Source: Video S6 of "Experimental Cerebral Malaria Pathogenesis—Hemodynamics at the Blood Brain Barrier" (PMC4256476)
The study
The authors use intravital confocal microscopy through a craniotomy in anaesthetised young CBA/CaJ mice to watch blood cells in small vessels of the brain cortex. They compare mice infected with Plasmodium berghei ANKA (PbA), which develop experimental cerebral malaria (ECM), with mice infected with P. yoelii 17XL, which reach very high parasitemia without neurological signs, and with uninfected mice.

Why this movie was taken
It belongs to the set that examines one leukocyte type at a time. It shows a cortical postcapillary venule in a PbA-infected mouse with ECM (day 6–8 in this study). Green: PE-conjugated anti-CD8a antibody, injected intravenously, labelling the surface of CD8+ T cells. Red: Evans blue, injected intravenously to show the vessel lumen; unlabelled blood cells appear dark against it. The parasites used in the study carry GFP; the caption assigns the green here to CD8a. Single panel, 50 frames, about 1.6 s apart, printed clock 0 to 79.87 s. Scale bar 20 µm.

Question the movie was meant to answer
Where are CD8+ T cells relative to the vessel, and how do they behave and what shape do they have over this period?

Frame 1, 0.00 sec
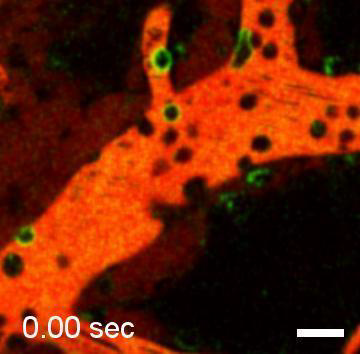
A cortical postcapillary venule drains narrower branches, and its endothelium, part of the blood-brain barrier, normally holds few leukocytes. In ECM, activated endothelium captures leukocytes through adhesion molecules, and CD8+ T cells are known from other work to be essential for the disease. This movie asks whether these T cells stay in the lumen, arrest, crawl or exit.

Here the venule is already crowded with leukocytes but still perfused: thin dark streaks in the Evans blue fit blood cells passing during the scan, while crisp round shadows, roughly 6–9 µm across, must be slow or stationary cells. Most shadows lack a clear CD8 rim, so other leukocytes probably outnumber T cells. At least four cells carry CD8a at their surface. Three are round: one nearly spans a narrow tributary, one sits near its mouth, and one lies against the main venule wall. The fourth is stretched to about 17 µm along a branch wall, suggesting spreading, crawling or deformation by flow. Cells that seem mid-lumen may rest on the wall above or below this optical section.

Evans blue haze flanks the vessel, consistent with leakage into a perivascular space. Irregular signal patches outside could be T cells or, probably, perivascular macrophages that took up antibody.

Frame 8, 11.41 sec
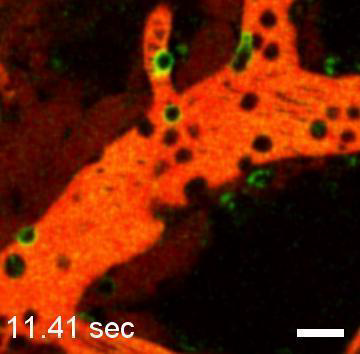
The CD8+ T cells already behave in two ways. The round T cells at the tributary mouth and on the venule wall keep their places to within about a micron over 11 s, as do most unlabelled leukocytes, whereas the red-cell streaks rearrange in every frame. The stretched T cell, by contrast, slides along its branch wall toward the venule by roughly 1–1.5 µm at both ends, about 6–9 µm/min, while neighbouring leukocytes in the branch stay put. In inflamed spinal cord vessels T cells crawl at 5–15 µm/min and in brain vessels they roll at several µm per second (PMC5387098), so this is a crawling pace, although flow dragging a tethered cell could look the same. Adhesion probably depends on LFA-1 and VLA-4, since blocking both displaces luminal CD8+ T cells in ECM (PMC5131904); the movie does not identify the molecules.

The tributary T cell creeps about a micron toward the venule, and CD8a signal gathers along its venule-facing edge. Red-cell shadows appear beside it and just beyond it at 6.5 and 8.2 s, so blood gets past.

At 6.5 s a compact labelled particle shows in the wider branch for one frame, presumably carried by blood; its identity is unknown. A round cell in the perivascular haze has a faint, fluctuating CD8a rim, too weak to identify it.

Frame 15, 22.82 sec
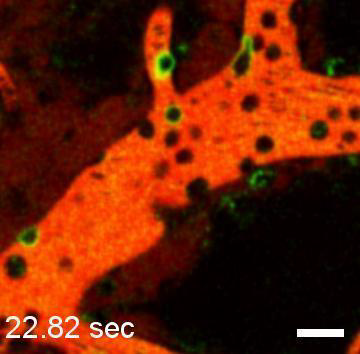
The stretched CD8+ T cell keeps moving along the branch wall while the two round T cells in the venule and at the tributary mouth stay arrested. Both ends of the stretched cell gain a little under 2 µm in 11 s, about 9 µm/min, so it travels without lengthening. Its rear has narrowed into a slim tail behind a broad body. A crawling T cell contracting its uropod would look like this, but so would a tethered cell drawn out by flow.

The tributary T cell advances another micron or so toward the venule. The tissue shifts by about 0.7 µm, mostly across the tributary, so drift does not explain this creep. Its CD8a-rich crescent persists on the venule side, which argues against flicker and for membrane spread or folded there.

Red-cell shadows behind this T cell are compact and change in every frame. Some appear beside it and beyond it at 13.0 and 16.3 s, so the vessel is narrowed but not closed.

At 16.3 s an unlabelled, leukocyte-sized shadow about 8 by 6 µm lies in the venule for one frame only. It fits a leukocyte carried past without adhering, so not every leukocyte here is captured.

The perivascular cell's CD8a rim is fainter again, while its dark body stays in view.

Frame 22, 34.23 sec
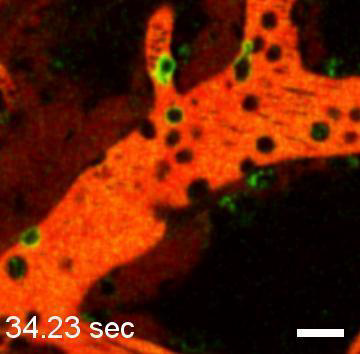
The stretched CD8+ T cell continues along the branch wall toward the venule at a steady crawling pace. Front and rear each gain about 1.5 µm over 11 s, near 7–8 µm/min, while neighbouring unlabelled leukocytes in the same branch shift only with the slight tissue drift. Body and tail advance together, and the tail has drawn into a small CD8a-bright knob joined by a tight neck. This resembles a crawling T cell pulling in its uropod through actomyosin contraction, although flow dragging a cell with a trailing tether could look similar. The pace is far too slow for rolling.

The tributary T cell has also edged roughly a micron toward the venule beyond the drift, with its CD8a-rich membrane spread more widely ahead of it, so the cell is lengthening in the direction it moves. Red-cell shadows upstream keep changing from frame to frame, so the tributary stays perfused. The other round T cells stay arrested, and none exits.

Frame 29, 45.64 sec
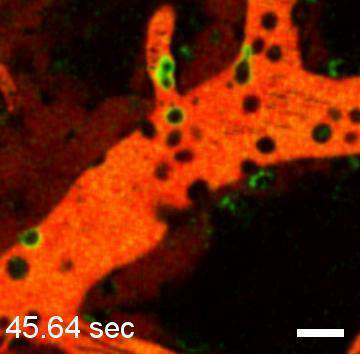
The T cell in the tributary is remodelling its shape, with its cell body apparently pushing into the CD8a-rich front it had spread toward the venule. A second dark compartment, about 4 µm wide, appears there around 39 s and enlarges, while the rear compartment barely moves, leaving a two-lobed cell about 14 µm long. T cells flow cytoplasm, and sometimes squeeze the nucleus, through a constriction in this way. Blood pressure from upstream could also drive the bulge, and a small second cell beside it cannot be excluded. Red-cell shadows upstream still change in every frame, so flow continues in this tributary.

The stretched T cell continues along its wall at much the same pace: front and rear gain between 1 and 1.5 µm beyond tissue drift, about 6–8 µm/min. Its tail follows without detaching, which fits crawling but does not rule out drag by flow. The round T cells remain arrested despite fast venular flow, and none crosses the wall.

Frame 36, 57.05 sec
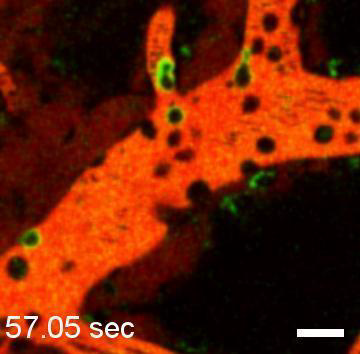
The tributary T cell is passing its contents forward through its waist. The rear dark compartment shrinks to a narrow slot, the front one enlarges, and by 57 s the two look partly joined within one CD8a outline. This reciprocal change makes a single cell likelier than the two-cell alternative. Its outer ends gain only about 1 µm toward the venule, so most of the change is internal: probably cytoplasm, perhaps with the nucleus, moving into the front. Rear contraction or pressure from behind could each drive this. Red-cell shadows upstream still rearrange, so blood keeps moving there.

The stretched T cell advances another 1–1.5 µm beyond drift, about 6–8 µm/min. Its knobbed tail thins but stays attached, consistent with continued slow crawling or drag.

An unlabelled leukocyte in the cluster below the tributary mouth has changed from nearly round to wedge-shaped, about 1.5 times longer than wide, without leaving its place. It may be spreading or polarising on the endothelium, so shape change is not confined to T cells.

The round T cells hold their places despite fast venular flow, and none exits. So within the same venule, arrest and slow displacement with shape change coexist.

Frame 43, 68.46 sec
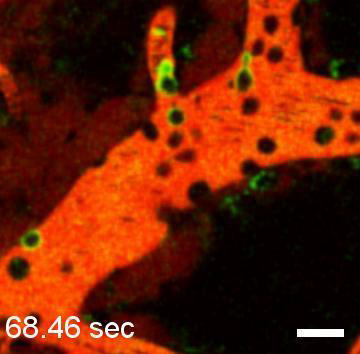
The tributary T cell has largely finished moving its contents through its waist. The front compartment is now one round dark body about 6 µm wide, while the rear pocket has closed into a solid CD8a-rich mass, so the brightest CD8a signal has switched from the front of the cell to the rear. This strengthens the single-cell reading: the front probably holds the nucleus and the rear is a collapsed, uropod-like region rich in folded membrane. Front and rear ends both gain about 1 µm or slightly more beyond drift, so pressure from upstream or rear contraction remains possible.

Upstream in this tributary, a compact signal about 5 µm long appears twice, at 63.6 s and again at 68.5 s, each time for one frame and in nearly the same place. Two particles carried by blood, or one briefly held and moving in and out of the plane, could do this: CD8+ fragments, or possibly GFP-expressing parasites in red cells.

The stretched T cell moves on by about 1–2 µm at its unchanged pace, with its narrow tail following. The round T cells stay arrested, and none exits.

The faintly rimmed round cell in the perivascular haze is fading, its shadow down by nearly half since 57 s, while other shadows stay sharp. It is probably moving out of the plane, though a local tilt of the tissue could hide it.

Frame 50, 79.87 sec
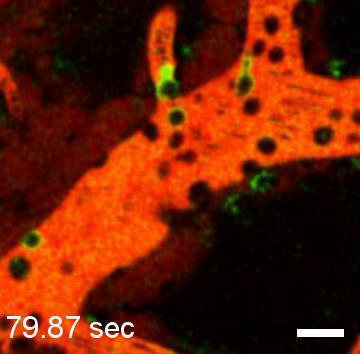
The tributary T cell keeps advancing with its rear now following: its CD8a-rich rear gains about 1–2 µm and its dark front about 1.5–2 µm, bringing the front to the tributary mouth, where it broadens slightly. This fits a cell retracting its uropod after shifting its contents forward, although upstream pressure could also push it.

The stretched T cell holds its pace. Both ends gain between 1 and 1.5 µm, about 6–7 µm/min, with the thin tail still attached. Both cells move in the presumed direction of drainage; T cells in inflamed spinal cord venules crawl both with and against flow (PMC5387098), so direction alone does not separate crawling from flow-assisted dragging.

The compact signal upstream is gone by 70 s, which fits a non-adherent or barely adherent particle. At 75 s a dense group of red-cell shadows, about 15 µm long, fills the lumen beside and behind the tributary T cell and has dispersed by the next frame, so red cells bunch there but are not held.

The round cell in the perivascular haze has almost vanished from this plane, while other shadows remain.

The round T cells remain arrested in a perfused venule. Over 80 s, the clearly rimmed CD8+ cells in the lumen stay there, either round and fixed or elongated and slowly displaced. No wall crossing is seen, though this is too short to exclude later exit.

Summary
In ECM, activated endothelium of cortical postcapillary venules captures circulating leukocytes while blood still flows. Throughout 0–80 s, crowds of leukocytes, mostly without a clear CD8a rim, stay in place while red-cell streaks in the venule rearrange. One unlabelled leukocyte turns from round to wedge-shaped by 57.05 s without moving off, and another is carried past at 16.3 s. Two round CD8+ T cells, one by the tributary mouth and one on the venule wall, move only with tissue drift, so they are firmly arrested, probably through integrins.

Two other CD8+ T cells move from the first frames. The stretched T cell advances steadily toward the venule by about 9 µm beyond drift, near 7 µm/min, without lengthening, while its rear narrows into a knobbed tail. This lies within the 5–15 µm/min reported for T cells crawling in spinal cord vessels (PMC5387098). The tributary T cell creeps in the same direction throughout. It gathers CD8a-rich membrane on its venule side by 22.82 s, becomes two-lobed by 45.64 s, transfers its contents forward by 68 s, and reaches the tributary mouth at 79.87 s. Crawling and pushing by flow both remain possible. No wall crossing is seen.

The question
The movie answers this partly. The four clearly rimmed CD8+ T cells stay in or against the lumen in every frame: one starts in a narrow tributary, one sits near its mouth, one lies on the venule wall and one on a branch wall. The two round cells stay fixed (compare 0.00 and 79.87 s). The two in side branches are elongated or deform, and move slowly toward the venule (compare 0.00, 22.82, 45.64 and 79.87 s). None rolls, detaches or is seen to exit.

Weakly labelled cells and patches outside the vessel cannot be identified as T cells, a single optical plane hides contact with the upper and lower walls, and 80 s in one venule cannot exclude slower crawling or later exit.

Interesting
1. The tributary T cell moves its dark interior through a waist, while its brightest CD8a membrane switches from front to rear. It could be squeezing its nucleus forward while retracting a uropod, or yielding to upstream pressure. The shape change is clear; its cause is uncertain. Nuclear and F-actin reporters, with measured upstream flow, would help.

2. The tributary T cell fills much of a narrow vessel, yet red cells slip past it at 6.5–16.3 s and a bunch beside it at 75 s disperses within one frame. Whether it slows flow is unproven: red-cell shadows upstream do not become denser with time, and an open narrow branch in the uninfected mouse shows similarly compact shadows. Line-scan red-cell velocity before and after the cell leaves, with z-stacks, would test it.

3. Labelled patches lie beside the venule although the antibody was given intravenously, and a faintly rimmed round cell in the perivascular haze fades from the plane between about 55 and 80 s while other shadows stay. The patches could be perivascular macrophages holding leaked antibody, T cells that exited earlier, or GFP-bearing parasite material; the round cell may be migrating in depth. I cannot choose, since mice with genetically labelled T cells reveal many perivascular CD8+ T cells in ECM (PMC4643016). An isotype-PE control, a macrophage marker, genetically labelled CD8+ T cells, z-stacks and spectral separation of PE from GFP would distinguish them.

